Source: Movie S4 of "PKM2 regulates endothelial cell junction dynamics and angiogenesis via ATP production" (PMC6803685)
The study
The authors silence PKM2 with siRNA or inhibit it with a drug in human umbilical vein endothelial cells (HUVECs) and in mouse retina, and test what this does to cell junctions, migration and blood vessel sprouting.

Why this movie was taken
It is the drug-treated half of a pair; Movie S3 is the vehicle control. A confluent, serum-starved HUVEC monolayer was scratched with a plastic pipette tip, and migration was stimulated with medium containing 5% serum. These cells were treated with shikonin, used as an inhibitor of PKM2 activity (1 µM in the scratch assay methods). Single panel, phase contrast, 10x objective, no fluorescent marker. One image every 20 min for 16 h, 49 frames. The printed clock reads 00:00 to 16:00 and is labelled 'min', but the legend says it is hh:mm. The printed scale bar is 50 µm; the legend says 100 µm.

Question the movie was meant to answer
How do endothelial cells treated with shikonin move, individually and as a group, after the monolayer is scratched?

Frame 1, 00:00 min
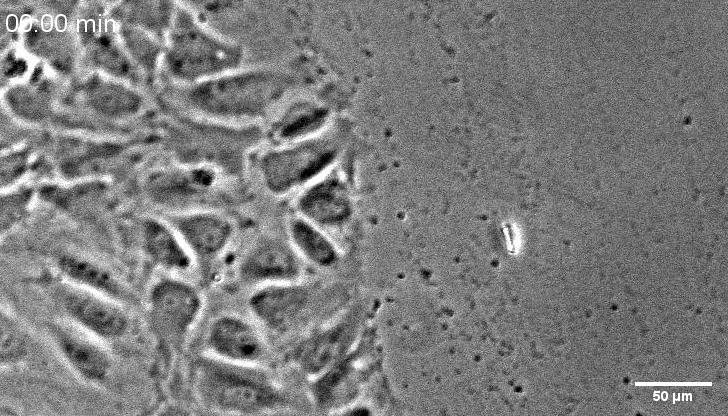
The system is an endothelial sheet that has just lost its neighbours on one side. In a resting monolayer, HUVECs are held together by VE-cadherin junctions tied to actin, and contact with neighbours restrains their movement. A scratch removes that restraint. Edge cells normally respond by pushing Arp2/3-driven lamellipodia into the free space and gripping the substrate with new focal adhesions, while intact junctions transmit pull to the cells behind, so the sheet advances together. Endothelial cells make most of their ATP by glycolysis, and PKM2 catalyses its last ATP-yielding step. Shikonin therefore tests whether PKM2 activity is needed for movement and for staying attached to neighbours, although it has other targets, so effects cannot be assigned to PKM2 from this movie alone.

At time zero the cells have barely begun to respond. The front is fairly straight, and the gap holds only scattered debris. Several edge cells are compact ovals or wedges with bright phase halos, which suggests thick, partly retracted bodies, probably from the scratch. A thin, low-contrast margin lies ahead of some, but no broad lamellipodium or clear leader cell is visible. Behind them, cells remain closely packed, some elongated side by side; phase contrast cannot show whether their junctions are intact.

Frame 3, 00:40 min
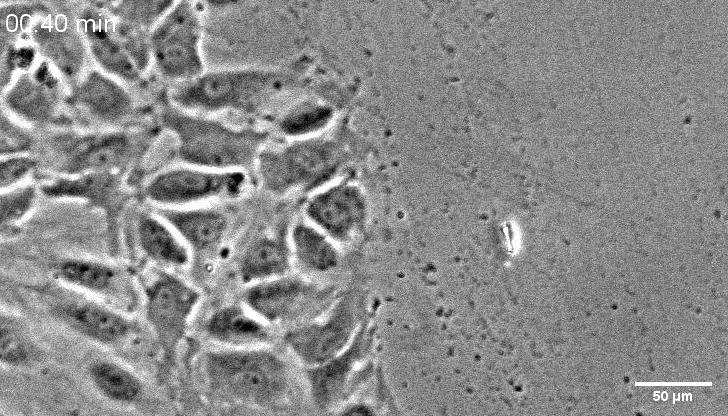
The edge cells are re-spreading after the scratch, but the sheet has not yet advanced. Two compact cells at the front broaden and flatten, and their nuclei and nucleoli become clearer, though slightly sharper focus may contribute. One of them pushes its free side roughly 8 µm toward the gap, while the margin as a whole stays almost where it was. This is probably actin-driven spreading with new adhesions, an early step that need not produce migration. No broad lamellipodium or leader cell has formed.

Other cells contract instead. Near the top of the front, a cell draws in the pointed side that faced the wound and becomes narrow and upright, with a smooth, thin or cell-free area beside it. Deeper in, one elongated cell gains stronger halos, consistent with thickening. Spreading and retraction are thus uncoordinated between neighbours. Actomyosin contraction or weakened adhesion could explain the retractions, but scratch injury could too, and shikonin's role cannot be judged here without the control.

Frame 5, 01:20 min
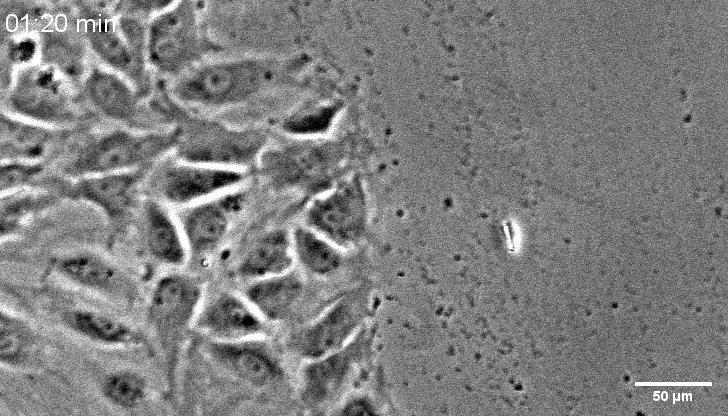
The monolayer is remodelling its internal contacts without yet moving into the wound. Between 00:40 and 01:20 the cell margin stays essentially in place, and no broad lamellipodium or leader cell appears, so protrusion is still not producing net migration.

Several rows back, an oval cell becomes a wedge and neighbours become more angular, with straight, bright borders between them. Straight borders suggest taut contacts, probably from actomyosin pulling on cells still anchored to one another, but halos mainly report steps in thickness and cannot show VE-cadherin or a true gap. The dark granules at the oval cell's tip end up across its border beside the neighbour, so that boundary has shifted, or the granules are surface debris.

At the front, one compact cell grows darker and more wedge-like, while another keeps a broad, flattened free side. The cell near the top that had retracted now seems to extend a thin margin toward the open area, suggesting its retraction was at least partly reversible. Neighbours still act out of step; attributing that to shikonin needs the control.

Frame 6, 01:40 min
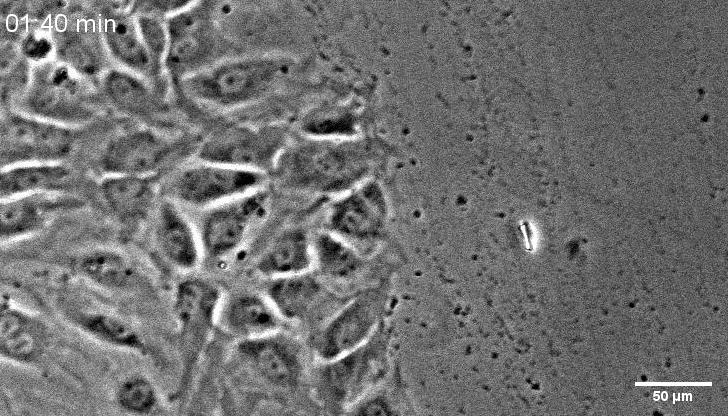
The sheet is still spreading and reshaping in place rather than migrating. The whole field, debris in the wound included, shifted about 10 µm toward the gap because the stage moved. Once that is subtracted, nuclei and margin have advanced by only a few micrometres at most.

The clearest change is in the compact, dark cell near the top of the front. It withdraws its upturned, haloed wound-facing tip and swings level into a narrow strip that stays dark, with a bright halo along its lower side. The cell therefore remains thick instead of re-spreading, probably because actomyosin tension has drawn in the tip and turned the body, although a loosened adhesion at the tip would do the same. Lower on the front, another cell takes a fuller oval outline with a clearer nucleus, though focus may contribute.

Behind them, the wedge-shaped cell and its neighbours keep their straight, bright borders, so the contacts are persisting while the cells adjust shape. The dark granules remain on the neighbour's side, so they are inside that cell or stuck to it. No leader cell has emerged.

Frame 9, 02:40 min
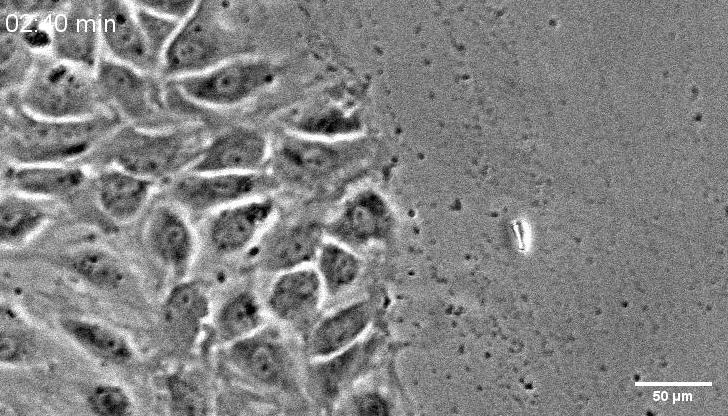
The first wound-directed movement comes from two cells in line, while the rest of the sheet mainly reshapes. The compact cell midway along the front pushes its wound-facing edge roughly 8 µm into the gap after stage drift is subtracted, but it becomes thicker and rounder, without a broad lamellipodium. The cell directly behind it flattens, and its nucleus travels about 15 µm toward the first, at least as far as that cell moves. It is therefore probably crawling on its own adhesions rather than only being towed, although a shared contact could carry pull either way. Other front cells gain less, so this is local, not sheet-wide, migration.

Several rows back, the wedge-shaped cells become plumper ovals, and some of the straight, bright borders between them start to curve. Tension along those contacts has probably eased or been redistributed, though junction state remains unseen. One cell with a long tail loses or flattens it by 02:20 and now has a jagged border with its neighbour, consistent with actomyosin drawing in the rear and contacts giving way unevenly. Dark granules travel with their cell, favouring internal or firmly attached material.

The dark cell near the top stays a narrow, thick strip; its wound-facing end gains several micrometres and it thickens slightly by 02:40.

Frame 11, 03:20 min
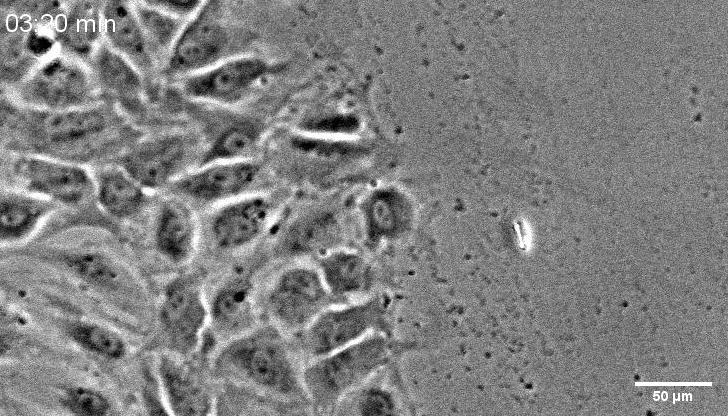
Two cells in line are now moving toward the wound while the sheet largely stays behind. The compact front cell midway along thickens at 03:00, with a dense rim and bright patches, then shifts forward and flattens around a clear nucleus by 03:20. Its nucleus advances about 13 µm in 40 minutes with no stage drift, so this is real translocation. Actomyosin contraction freeing the rear, followed by renewed spreading, would fit. Only a narrow margin lies ahead of it. The nucleus of the cell behind moves about 11 µm in the same time while its pale, flat area extends into the space the first cell left, so it keeps pace. A remaining contact, or simply free substrate, could guide it.

Just below, front cells broaden and several halos between them weaken, consistent with flattening, but their margin gains little ground. Near the top, the dark cell narrows again and its flat neighbour gains a matching dark band along their shared border; both are probably thickening there. Front neighbours elsewhere therefore remain out of step, and shikonin's contribution still needs the control.

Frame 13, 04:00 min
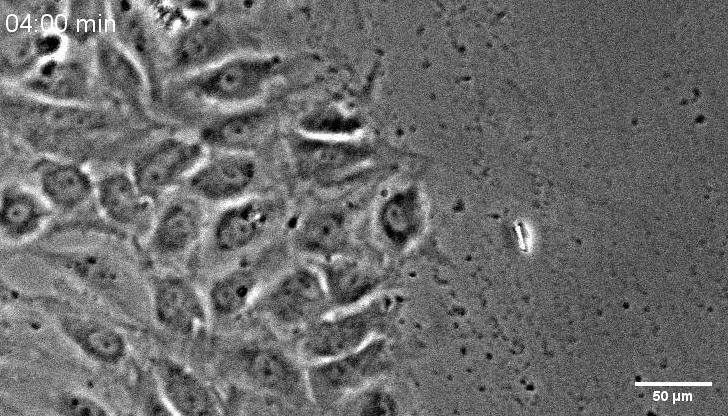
The cell midway along the front keeps crawling into the wound, and the cell behind it still keeps pace. With the stage steady, the lead nucleus advances about 9 µm, more slowly than before. The body darkens and becomes lozenge-shaped, so it is again thick and probably contracted, with only a faint, thin margin ahead. The follower's nucleus shifts roughly 11 µm and its outline becomes clearer, which favours real following over mere filling of vacated space, although an intact junction between them cannot be seen.

Near the top, the dark cell stays narrow and stationary, while its neighbour's dark band spreads out to reveal a nucleus and a thin point reaches toward the gap, consistent with flattening and protrusion. Lower front cells change shape but gain little ground. Further back, several elongated or wedge-shaped cells become rounder.

A ragged, bright cluster appears at the upper edge by 04:00; it could be a blebbing, dying cell or debris.

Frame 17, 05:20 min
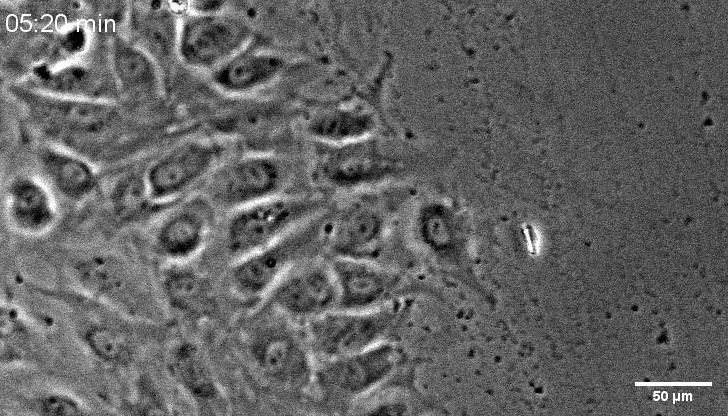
The front is now partly moving in file. The lead cell has crawled about 20 µm into the wound after drift is subtracted, close to its earlier pace. It stays compact and haloed until 05:00, then flattens and drives out a long, tapered process ahead and to one side by 05:20, probably actin-driven protrusion finding new adhesions. The follower's nucleus keeps nearly the same distance behind, which strengthens the case for coupled movement, although shared guidance could do the same without a junction.

Behind the follower, granule-bearing cells elongate toward the gap along straight bright borders, so polarisation now reaches deeper rows. The lower front hardly advances. The dark upper cell broadens without moving; its neighbour advances, briefly thickening near 05:00.

Far back, an angular cell rounds up strongly. Its nucleus remains discernible, so detachment or contraction is as plausible as early mitosis. The ragged cluster compacts and mostly leaves view, its identity unresolved.

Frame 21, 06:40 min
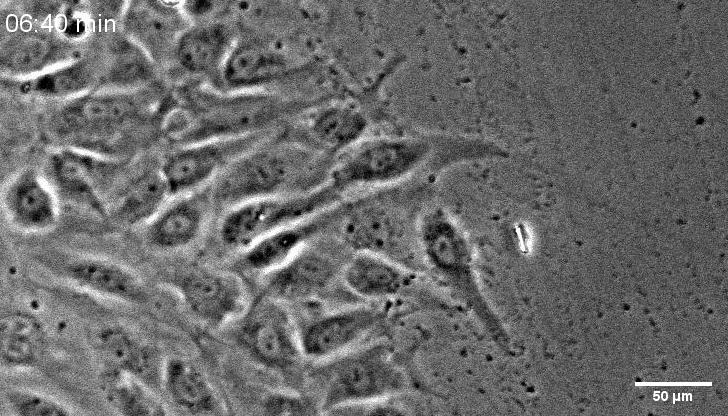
The front now has two independent leaders that steer differently. The cell just below the dark upper cell is the second. It thickens into a dark strip at 05:40, then drives a broad, tapering process into the wound while its nucleus advances about 25 µm after drift subtraction. Contraction freeing its rear while front adhesions hold probably explains that order. Behind it, the granule-bearing cell stretches a long arm to its tail, suggesting pull through a retained contact or active following. The cell alongside instead narrows and thickens.

The original leader travels about 15 µm, along its own process and more parallel to the front than into the wound; that process lengthens to roughly 80 µm from the nucleus. Its flattened follower travels just as far, about 15 µm, but straight toward the wound without turning with it, which weakens the case for tight coupling.

The dark upper cell stays nearly fixed. The rounded cell far back has neither divided nor re-spread, making mitosis less likely.

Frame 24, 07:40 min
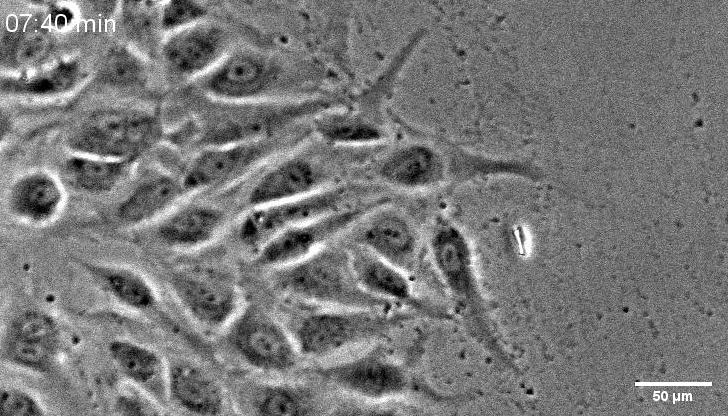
The second leader now advances by stretching a long process ahead and drawing its body up behind it. Its nucleus moves about 18 µm into the wound and its process tip gains about 20 µm. The spindle-shaped body becomes a compact oval by 07:20, then flattens slightly, probably because actomyosin pulls in the rear while front adhesions hold. The dark strip linking it to the granule-bearing cell's arm fades as the two cells' bodies both move forward, so any remaining contact is thin or lost; phase contrast cannot distinguish these.

The original leader slows to roughly 7 µm along its process. Its follower gains about 11 µm and closes the distance, further evidence that it crawls under its own power.

Protrusion is spreading along the front: a branch above the second leader lengthens and broadens at its base, though its owner is unclear, and lower cells extend tapered points. These narrow processes, rather than one broad shared lamellipodium, suggest individual steering. The dark upper cell narrows again. The cell rounded far back remains undivided.

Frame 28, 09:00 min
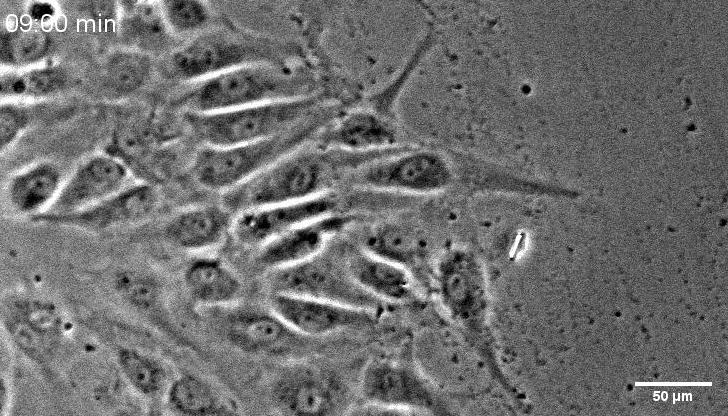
The front is progressing by separate cycles of process extension and body catch-up. The second leader's process stalls from 08:00 to 08:40, then its visible tip gains almost 20 µm by 09:00; its nucleus advances only about 8 µm over the whole interval. Protrusion is therefore outpacing rear retraction, although some of the gain could be thickening of a faint tip already there. The original leader does the reverse: its process tip stops advancing early, then its body travels about 20 µm along it and broadens, as expected if actomyosin pulls the body toward anchored adhesions.

The dark upper cell finally moves, broadening and advancing about 14 µm. The branch above it narrows to a tapered arm on a web-like base. That base touches the dark cell's flank but also runs back toward the elongated cells stacked behind, so closeness alone does not make the branch its own.

Behind the leaders, several cells line up toward the gap, while the granule-bearing cells shorten their arms and another cell contracts, so pull is not transmitted evenly. Far back, the rounded cell begins to flatten by 09:00 without dividing, favouring reversible contraction over mitosis or death.

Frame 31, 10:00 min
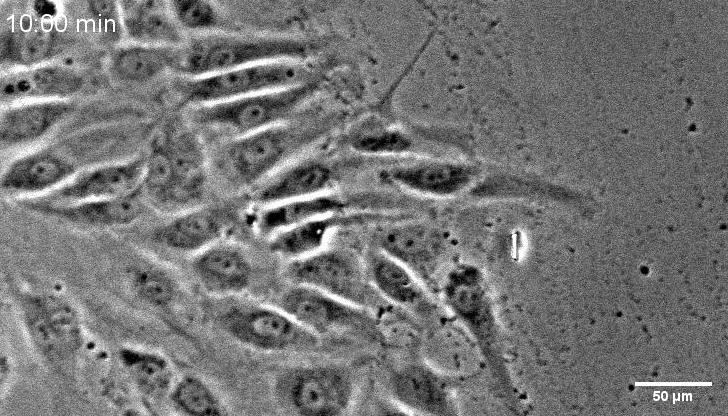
Leaders and followers are still advancing by separate contraction and protrusion cycles, and the dark upper cell has begun to protrude toward the wound. Its body narrows as a faint, flat extension appears ahead of it, probably actin-driven spreading drawing cytoplasm forward. The branch beside it, which points along the front, thins to a thread while its tip stays put. The tip is probably still held by adhesions while cytoplasm drains back into the owner, which is not yet clear.

The second leader's catch-up phase resumes: its body travels about 14 µm into the wound and its rear tapers, while its process gains roughly 10 µm. The original leader thickens at the rear and moves about 10 µm into the base of its process without extending the tip, consistent with rear contraction toward fixed front adhesions.

Behind them, the two granule-bearing cells remain compact, but the lower one extends a thin arm toward the gap, so they are polarised without obviously being towed. A lower front cell shifts more than 15 µm, so movement is now less confined to the leaders. The formerly rounded cell far back elongates, further supporting reversible contraction.

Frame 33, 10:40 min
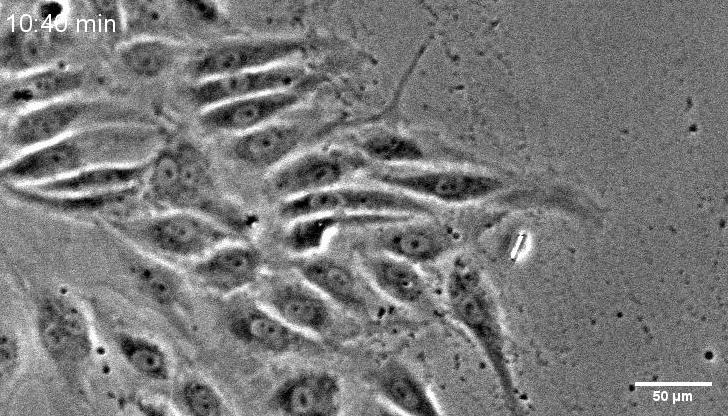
The followers are now joining the advance one cell at a time. Of the two granule-bearing cells, the upper one flattens enough to reveal its nucleus and becomes a long spindle extending into the space behind the second leader, while its neighbour stays compact behind a bright, concave front. Its arm does not lengthen. Adjacent cells at opposite phases of contraction and spreading suggest individual cycles rather than a shared pull.

The second leader's body moves about 10 µm and stretches out, and its process tip gains a similar distance, so protrusion and body movement are briefly matched. The original leader gains several micrometres; its dark, blunt rear thins and elongates, probably as contraction eases.

The dark upper cell moves roughly 9 µm toward the wound. The anchored thread does not move with it: its base curves past the dark cell toward the stacked cells behind, so it is probably one of their processes, still held at its tip while the dark cell slides by.

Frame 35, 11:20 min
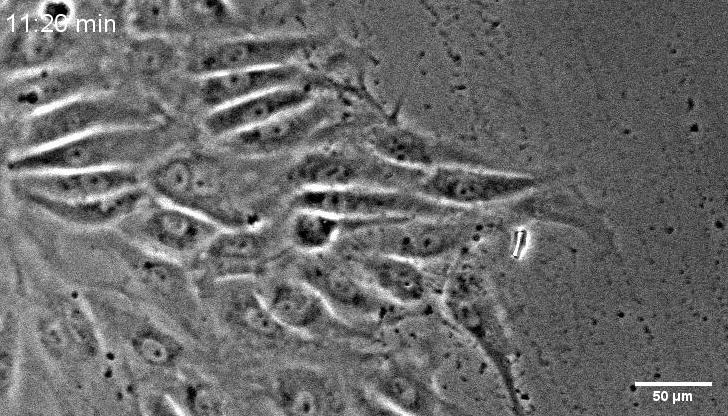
The cells are letting go of an old adhesion while the front keeps moving. The thread stayed anchored until 11:00, then lost about 40 µm by 11:20, leaving a stub. So abrupt a loss suggests its tip adhesion released and tension pulled it back, though breakage or thinning below visibility is possible. Dark, branched processes from the stacked cells behind now run to its base, supporting their ownership, while the dark upper cell advances about 8 µm and flattens.

The second leader's nucleus moves about 12 µm and its body sharpens. A bright border now separates that body from the flat process beside it, so the process may belong to a follower. The compact granule-bearing cell rounds further, but its persistent arm favours contraction over mitosis.

Deeper in, a cell with two visible nuclei (or two overlapping cells) spreads toward the wound against a sharpening, straight border, consistent with a taut contact. Cells farther back lose halos, suggesting flattening, though focus may contribute.

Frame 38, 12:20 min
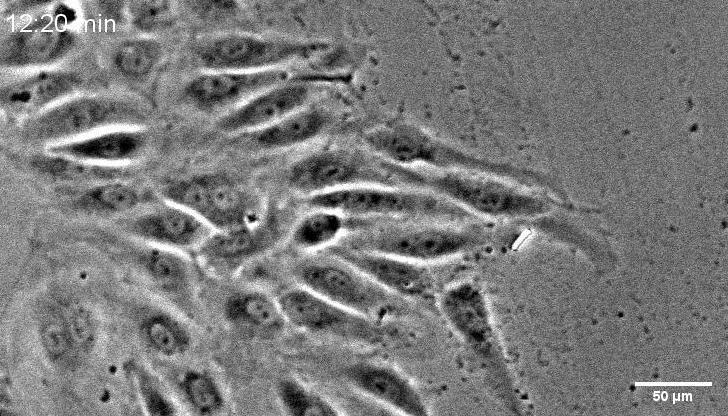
The stacked cells behind the dark upper cell are abandoning their anchored process. Its branches hold until 11:40, then by 12:00 collapse into a short, dark spike drawn back about 25 µm toward those cells, and nearly 40 µm by 12:20. This fits adhesion release followed by contraction.

Deep in the sheet, a spindle-shaped cell lets go similarly: its long tail shortens by roughly 25 µm, mostly between 11:40 and 12:00, and its body thickens while its nucleus shifts about 20 µm toward the wound. The cells just below it lose halos and flatten, so contraction remains local.

At the front, the second leader's nucleus advances nearly 18 µm, while the flat process ahead narrows and its tip barely gains. The dark upper cell's nucleus hardly moves, but a long process now follows the leader's flank, probably from this cell.

The paired nuclei deeper in move together within one outline, favouring a binucleate cell. The compact granule-bearing cell elongates without dividing.

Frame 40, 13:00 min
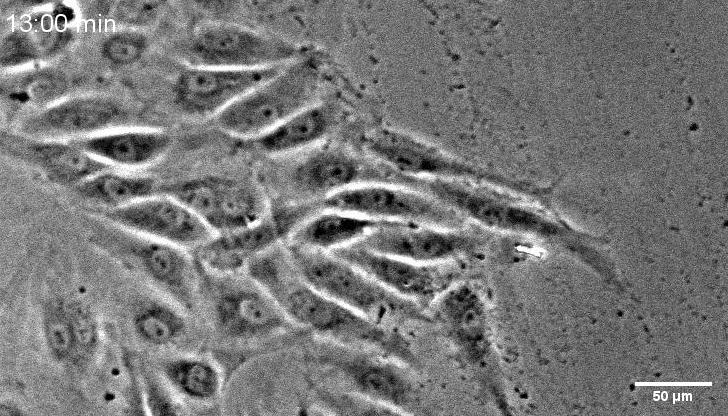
The cells are exchanging roles within their contraction cycles, with little net gain into the wound. The compact granule-bearing cell re-spreads into a pointed spindle with a visible nucleus, and the deep spindle-shaped cell that dropped its tail broadens and moves roughly 10 µm toward the gap. Neither has divided, so both contractions were reversible.

The stacked cells do the opposite. Their spike shortens and is gone by 13:00, and their tips fall back about 25 µm, leaving granules along the abandoned edge. Adhesion loss without replacement protrusion probably cost them that ground.

The second leader's nucleus shifts nearly 10 µm along the front rather than into the wound, while the flat process ahead tapers to a longer point. Dark cytoplasm now runs into that process, so it probably belongs to this leader, not a follower. The original leader stalls.

Deeper in, near the lower edge, a smooth area opens with an arched border: either a gap or a very thin cell, which phase contrast cannot distinguish.

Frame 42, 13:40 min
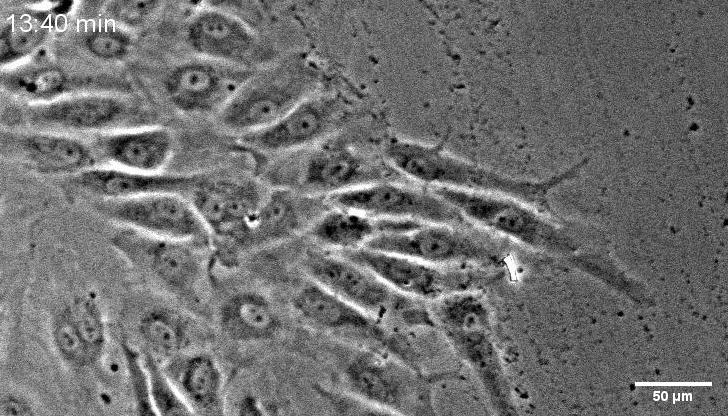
The front is advancing again as single cells, led by new protrusion from the dark upper cell. Its process along the second leader's flank forks by 13:20, and one branch reaches roughly 25 µm outward before thickening by 13:40, while its body follows by about 10 µm. Splitting of the actin-rich tip, with each branch probing for adhesion, would fit. The second leader turns back toward the wound: its process tip gains about 20 µm and its nucleus about 10 µm. The original leader remains stalled.

The stacked cells are losing their outward shape instead. Their uppermost tip withdraws and two bodies broaden around clear nuclei as halos fade, suggesting flattening while the old anchorage is given up; granules remain at the abandoned edge.

Behind the leaders, the lower granule-bearing cell blunts from its spindle shape by 13:20, so its re-spreading was not sustained, then lightens, with a thin strip ahead that may be its process. Deeper in, the arched border fades, so that smooth area may have been a thin lamella, although spreading into a gap is equally possible.

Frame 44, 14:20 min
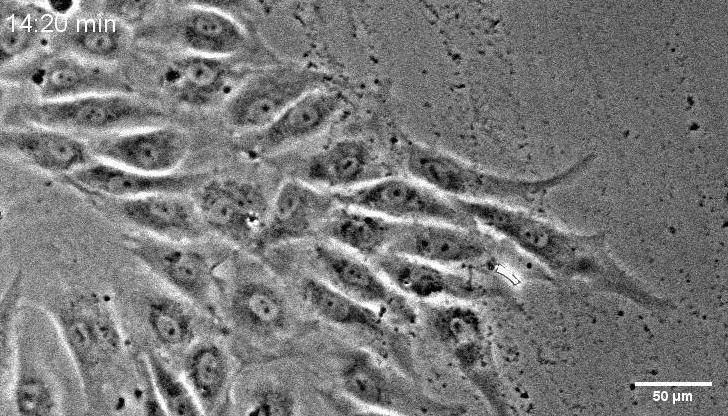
The two most advanced cells are crawling with bodies and tips out of phase, and the dark upper cell has settled on one direction. Its forked process is already one smooth, concave arm by 14:00, while the tip gains only about 5 µm and the nucleus follows by about 15 µm. Probably one branch kept its adhesions and the other was withdrawn or absorbed.

The second leader's nucleus travels about 20 µm, at a nearly even pace, whereas its process tip pauses until 14:00 and then gains roughly 12 µm, with a new side spike. Actin-driven protrusion at the tip thus stops and restarts while rear contraction keeps the body moving. The original leader's nucleus shifts about 9 µm back toward the sheet and along the front as its wound-facing halo fades, so it is flattening and losing ground rather than only pausing.

Behind them, the dark compact cell re-spreads around a clear nucleus without dividing, again reversible contraction. Deeper in, dark spikes between neighbours disappear by 14:20 while an adjacent cell becomes angular, so local contacts are still being remodelled.

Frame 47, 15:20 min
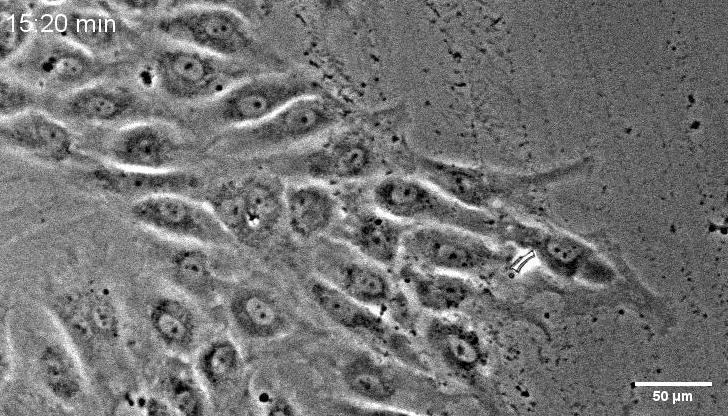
The leading cells are mainly in body catch-up, while new thin protrusion starts beside and behind them. The second leader's nucleus moves nearly 20 µm into the wound, but its process tip gains almost nothing; its body becomes a blunt, haloed oval and the process ahead pales and flattens. Rear contraction pulling cytoplasm toward anchored front adhesions would fit. The dark upper cell does the same, its nucleus shifting about 17 µm over the hour, slightly faster toward the end, behind a stationary tip. Just behind them, a spindle-shaped cell withdraws its tail by 14:40 and keeps a rounded rear, while its nucleus moves little.

The original leader resumes, its body moving about 14 µm along its fading process. Between it and the second leader, a broad, pale lamella spreads outward, its owner unclear. By 15:00 a fine process also extends about 20 µm outward near the stacked cells, probably from the lower one, suggesting that retracting cells can protrude again. Deeper in, an angular cell becomes a compact oval, so the cycles remain unsynchronised.

